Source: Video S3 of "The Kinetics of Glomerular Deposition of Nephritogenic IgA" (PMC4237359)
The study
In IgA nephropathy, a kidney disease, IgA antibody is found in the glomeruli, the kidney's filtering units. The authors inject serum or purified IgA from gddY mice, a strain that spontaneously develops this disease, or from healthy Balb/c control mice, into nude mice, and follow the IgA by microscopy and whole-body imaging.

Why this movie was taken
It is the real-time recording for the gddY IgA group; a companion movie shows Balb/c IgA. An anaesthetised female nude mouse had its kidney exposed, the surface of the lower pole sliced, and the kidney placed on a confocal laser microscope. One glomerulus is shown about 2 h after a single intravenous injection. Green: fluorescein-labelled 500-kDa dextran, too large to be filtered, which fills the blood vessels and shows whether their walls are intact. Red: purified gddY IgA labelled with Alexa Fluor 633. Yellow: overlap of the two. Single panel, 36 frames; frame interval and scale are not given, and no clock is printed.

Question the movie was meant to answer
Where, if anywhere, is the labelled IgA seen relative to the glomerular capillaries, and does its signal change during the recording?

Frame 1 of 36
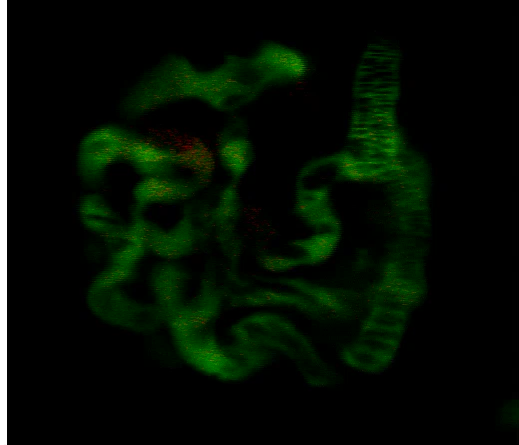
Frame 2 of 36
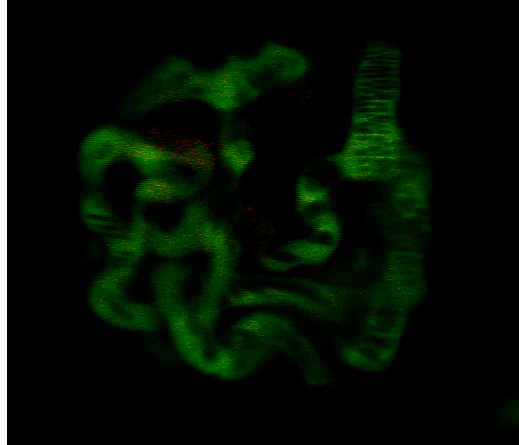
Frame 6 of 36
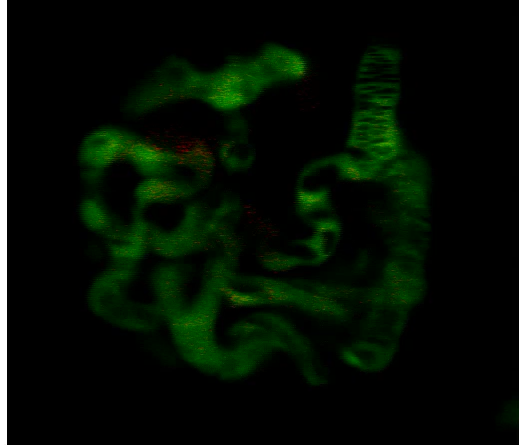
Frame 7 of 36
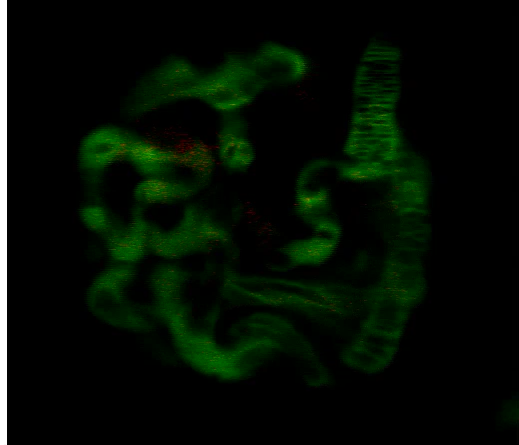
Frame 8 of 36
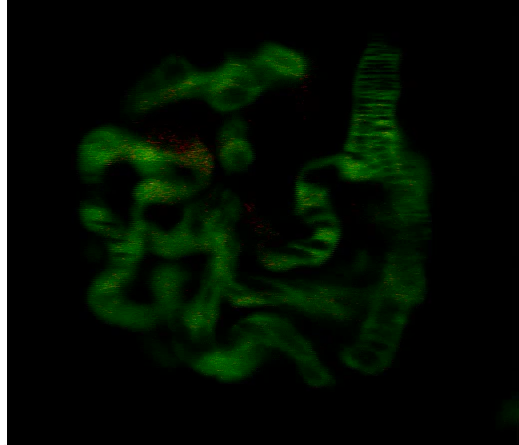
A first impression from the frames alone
The main gddY IgA deposit is a wide extravascular dome on one side of one loop, fixed while blood moves past. Seen: the strongest IgA signal straddles the loop's convex edge. It reaches well into the dextran-free cleft and is far broader than a thin wall line. It keeps its outline in every frame while plasma and cells in nearby capillaries change. Inference: IgA held in a mesangial area, or in a capillary wall cut en face, fits better than plasma IgA or dextran bleed-through. The one-sided shape suggests a local entry site. An out-of-plane capillary that holds IgA but no dextran is another possibility.

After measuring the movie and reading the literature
Kidney antibody patch beyond dextran-filled blood, already charted
In one kidney-filter loop of one mouse, a fixed patch of injected antibody bulges about 3-4 micrometres beyond the dextran-filled blood space; it matches a spot the authors already tracked over two hours, and one optical plane cannot prove that it lies outside a vessel.

In IgA nephropathy it matters whether IgA stops in the capillary wall, lodges in the mesangium between capillaries, or merely circulates. The reader's dome is real in this single glomerulus: its outline is present in 36 of 36 frames. About a third of it lies where dextran is nearly absent, and there it is about 27 times redder than other pixels with equally little dextran. It overhangs the lumen by roughly 3-4 um, on an inferred scale. It fades slightly and does not grow.

The tests that would settle the compartment cannot be run here: bleaching, a free-dye control, cell markers and the original z-stack. One test I could run came out mixed. Dome red does not follow dextran in the neighbouring loop lumen (r=0.24), but it does rise and fall with the green signal at its own pixels (r=0.54-0.74). Shared location or tiny focus movements would both do that. Most other yellow spots, 10 of 12, follow dextran closely and look like bleed-through or plasma IgA.

Two points need changing. This is not the main deposit of the glomerulus. Video S1 appears to show the same tuft (correlation 0.61, mirrored control 0.37), and there the matching patch is dull beside near-saturated deposits. And the blood seen moving is in neighbouring vessels: the dome's own loop shows cell-like shadows in under 1% of samples, against 3-22% elsewhere. I do not link this to IgA, because 5 other low-event zones carry little red and the Balb/c glomerulus has such zones too.

A mesangial area or a wall seen face-on is my best reading, at about 55%. Low projected dextran over the patch in S1 (median 48 against 84 in other capillaries) argues against a well-filled hidden capillary. A depth offset between colours of about 1.5-3 um and a red peak several micrometres deeper than this plane argue the other way. Mesangium and wall cannot be separated, and the local entry site is untested.

The source paper already contains the object. Fig 3b shows it over time and Fig 3c plots it as region 1, the slowest-growing of six at about 1.8-fold. Text and Fig 1 report capillary-wall, mesangial and paramesangial deposits. One Balb/c glomerulus shows no comparable red-only zone: largest 98 px, or none after gain scaling, against 710 px here. PMC9395370, with human IgA1 complexes, proposes the same endothelium-to-mesangium route. What remains new is small: the measured overhang and one quiet loop, without replication.

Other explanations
(a) Out-of-plane capillary or luminal/wall deposit made to look extravascular by the depth offset between colours: about 32%. For: offset, deeper red peak, local red-green coupling, tube-shaped deposits elsewhere in S1. Against: low projected dextran over the patch. Deep dextran is attenuated and the visual hull is only an upper bound, so not excluded.
(b) IgA aggregate or stasis inside a stalled segment: about 8%. For: no visible cell passage in the loop. Against: the loop is evenly dextran-filled, and about a third of the dome lies beyond it.
(c) Bleed-through or plasma IgA: about 2% for the dome, because red is high where green is almost absent and does not follow the loop lumen; likely for most other yellow spots (10 of 12, r>=0.73).
(d) Autofluorescence: about 3%. A static red patch of 451 px (r=-0.04) exists at the edge of the Balb/c field. Against: Fig 3c region 1 rises after injection, though only about 1.8-fold.
(e) Drift or repeated frames: rejected.

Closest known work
Nearest: PMC4237359 (source, opened): same patch plotted as Fig 3c region 1, and mesangial/paramesangial deposition reported; not measured against dextran or flow. Nearest other paper: PMC9395370 (opened in passages): human Gd-IgA1-IgG complexes in nude mice deposit in glomerular capillaries and mesangium, with rapid glycocalyx loss by real-time imaging; same proposed endothelium-to-mesangium route, different antibody and readout. PMC10853438 (abstract only, not opened): gddY-derived antibody binds mesangial cell surface and glomeruli in vivo. Left as new: only the measured overhang and the absence of visible cell passage in this one loop.

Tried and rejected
My first-draft claim that dome red is independent of dextran was too strong: local coupling is r=0.54-0.74; only independence from the loop lumen survives. Simple bleed-through: rejected for the dome by the matched-dextran test. Mirrored S1 registration as control: 0.37 against 0.61. Red-patch match at no shift 0.63; local peak 0.67 at 10 px; distant shifts at most 0.53. Shifts of about 25 px in some S1 rows were discarded as at the search limit or deposit-dominated. IgA linked to low flow in general: rejected, 5 other low-event zones have little red. gddY against Balb/c intensity not compared: gains differ.

